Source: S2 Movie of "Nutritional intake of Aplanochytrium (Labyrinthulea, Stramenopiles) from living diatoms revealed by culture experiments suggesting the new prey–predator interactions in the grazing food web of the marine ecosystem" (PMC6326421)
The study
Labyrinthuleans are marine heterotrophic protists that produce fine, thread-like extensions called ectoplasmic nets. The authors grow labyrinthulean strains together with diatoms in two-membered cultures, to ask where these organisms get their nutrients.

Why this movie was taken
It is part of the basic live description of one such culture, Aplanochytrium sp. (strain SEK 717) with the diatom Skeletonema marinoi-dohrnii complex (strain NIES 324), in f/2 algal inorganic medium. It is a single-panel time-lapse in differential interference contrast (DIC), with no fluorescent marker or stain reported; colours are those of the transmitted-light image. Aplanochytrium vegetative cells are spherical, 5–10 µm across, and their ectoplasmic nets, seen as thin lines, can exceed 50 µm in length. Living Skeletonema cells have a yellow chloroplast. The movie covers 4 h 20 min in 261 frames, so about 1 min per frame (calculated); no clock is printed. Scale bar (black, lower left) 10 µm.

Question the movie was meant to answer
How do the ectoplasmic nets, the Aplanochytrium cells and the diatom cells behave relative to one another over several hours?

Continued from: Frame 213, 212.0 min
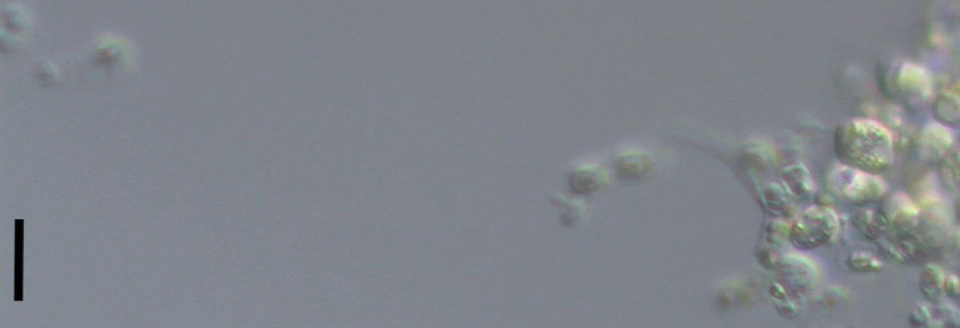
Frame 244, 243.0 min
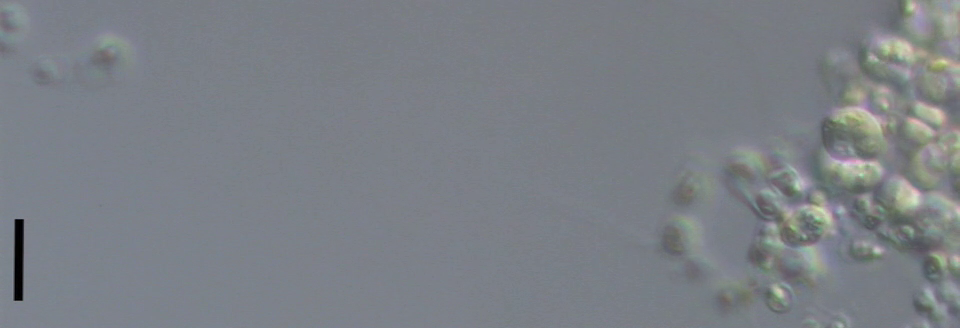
The ectoplasmic net brings the *Skeletonema* chain almost to the aggregate, mainly by folding it inward. The leading diatom travels about 8 µm, its partner 13 µm and the small companion about 17 µm, fastest around 228–238 min. The gap to the docked group halves to about 8 µm, and the companion ends some 5–6 µm from the lower pigmented cells. A second, barely resolved net from those cells may be pulling the free end. Local flow is possible, but distant cells stay put. A faint thread also extends outward from the chain, so it may have other attachments.

The large granular cell gathers its yellowish contents toward one side while a clear pocket forms beside its neighbour, probably through cytoplasmic reorganisation. Behind it, a rounded body resolves by 228 min into two parallel, pigmented halves; division is possible, but rotation or focus could reveal an existing pair. Aggregate-edge cells spread 1–4 µm, so the mass is not simply compacting. Digestion remains unshown.

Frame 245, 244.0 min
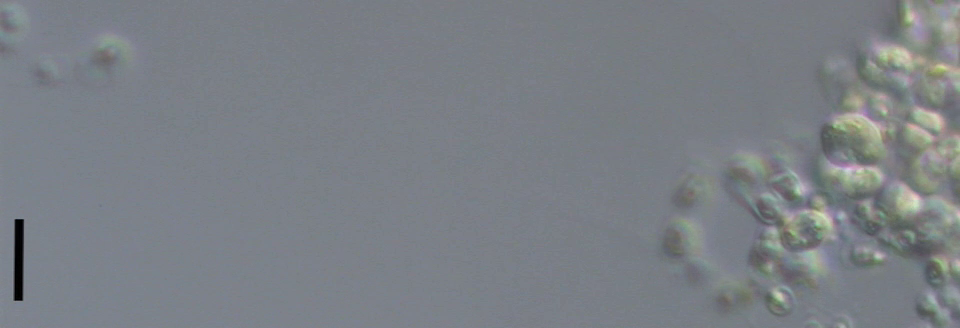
The aggregate behaves as one mechanically linked body this minute: the large granular cell, the paired pigmented halves behind it, the oval cell and the docked group all shift about 0.55–0.75 µm the same way, almost entirely across the line of pull. The distant cells scarcely move, so this is not stage drift. Adhesion and nets between cells probably transmit the load, and the pull may come from outside the field, though settling or local flow remains possible.

The *Skeletonema* pair shifts about 0.35 µm in the same direction and only about 0.1 µm inward, so the chain follows the aggregate at roughly half its displacement and hauling has almost stopped. That fits a flexible tether that passes on only part of the movement. The faint outward thread is now barely resolved, through defocus or loss of tension.

In the large granular cell the clear pocket looks smaller and its contents rearrange, consistent with continuing cytoplasmic movement or a slight focus change. The pigmented halves keep their spacing, so they show no further separation. Digestion remains unshown.

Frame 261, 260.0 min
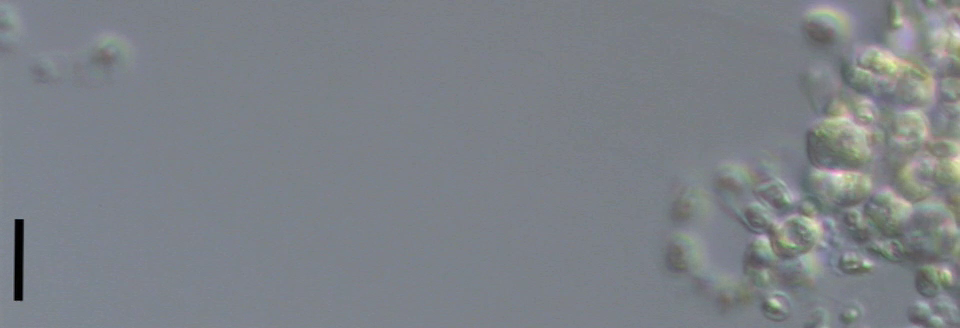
The captured *Skeletonema* chain stays folded against the aggregate edge and moves largely with it. The pair travels about 1.6–2 µm along the edge, mostly by 255 min, and its gap to the docked group barely changes because aggregate cells shift about 1 µm the same way. The small companion's gap to the lower pigmented cells closes from about 5 to 3 µm, consistent with an unresolved second net holding that free end. Aggregate cells also shift 1–1.5 µm outward while distant cells stay put, suggesting loosening or outward pull rather than drift.

A defocused rounded cell, faintly visible over the aggregate's upper cells at 257 min, moves about 6–7 µm into open medium by 260 min, with a second body briefly behind it at 259 min. At over 2 µm/min it outpaces the usual hauling, so gliding, tether release or a push are possible. The pigmented halves nearby alternate between a rounded outline and two halves over the last five minutes, so rotation, focus or overlap affects their look and neither division nor fusion can be read from it.

The large granular cell becomes flatter-sided against its neighbour and keeps its pigmented contents. The movie ends with contracted diatoms gathered at the aggregate; uptake of their contents is not shown.

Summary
*Aplanochytrium* probably gathers diatoms through its ectoplasmic nets, which tether cells and transmit pull to an aggregate of mixed cells. At 0 min long threads already cross the medium. Before any hauling, both cells of a *Skeletonema* pair collapse: the nearer at 3–5 min, its partner at 37–39 min, each leaving a small pigmented mass in a clear outline. By 39–56 min the pair swings into line with a straightening thread. After a sudden jerk at 59–60 min, sustained hauling begins: the leading diatom travels about 50 µm by 183 min, averaging 0.4 µm/min and peaking near 0.65 µm/min at 128–142 min. An upper pigmented pair and a trailing group, also with shrunken contents, come in too, the group docking by about 150–161 min, while a Y-shaped branch moves inward and disappears after about 112 min. Hauling slows from about 170 min. The chain then rocks and pivots on a slack, arched tether and, at about 224–238 min, folds against the aggregate. By 260 min the gap is almost empty of cells and visible threads. Retraction, perhaps actin-driven, fits best, but its mechanism is unseen.

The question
The movie answers partly. The nets straighten, bend, branch, shorten and disappear from view, and attached diatoms move toward the aggregate with them. The frames at 60, 128 and 183 min show this best: the same pair nears the aggregate on a visible thread, while distant cells hardly move, arguing against bulk flow. The inward-moving Y-junction (60–94 min) favours retraction over gliding on fixed tracks. The diatoms do change: their contents contract suddenly, then keep a steady amount of pigment while in focus (56–144 min). In other co-cultures of this strain, net adhesion, aggregation and content contraction are taken as stages of predation (PMC13685785), so attack through the nets is plausible. *Aplanochytrium* behaviour is less clear: probable cells mostly stay at the aggregate edge, and some identifications are insecure. Net contact at the moment of collapse, uptake and digestion are unresolved, so nutrient transfer is not directly shown.

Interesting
1. Both diatoms of the pair collapsed within one or two minutes each, the nearer one first, long before delivery. Sure of the collapse, unsure of its trigger. It could be enzymatic attack or membrane failure at an unresolved net contact, or independent death. Combine chlorophyll autofluorescence, a membrane-integrity dye and a net membrane stain, with diatom-only cultures as control; isotope-labelled diatoms would test carbon transfer.

2. Cells at different distances travelled similar amounts (79–94 min), yet gaps between tethered cells later closed (95–161 min). Net may be taken up at the aggregate and also shorten along its length. Moderately sure. Track beads stuck to threads or photobleached membrane marks, with and without actin inhibitors.

3. The sudden jerk at 59–60 min moved several cells unequally and pulled the Y-branch taut, suggesting that linked threads store and share tension. Fairly sure of coupling, unsure of its trigger. Cut single threads with a laser and measure recoil, with free beads reporting flow.

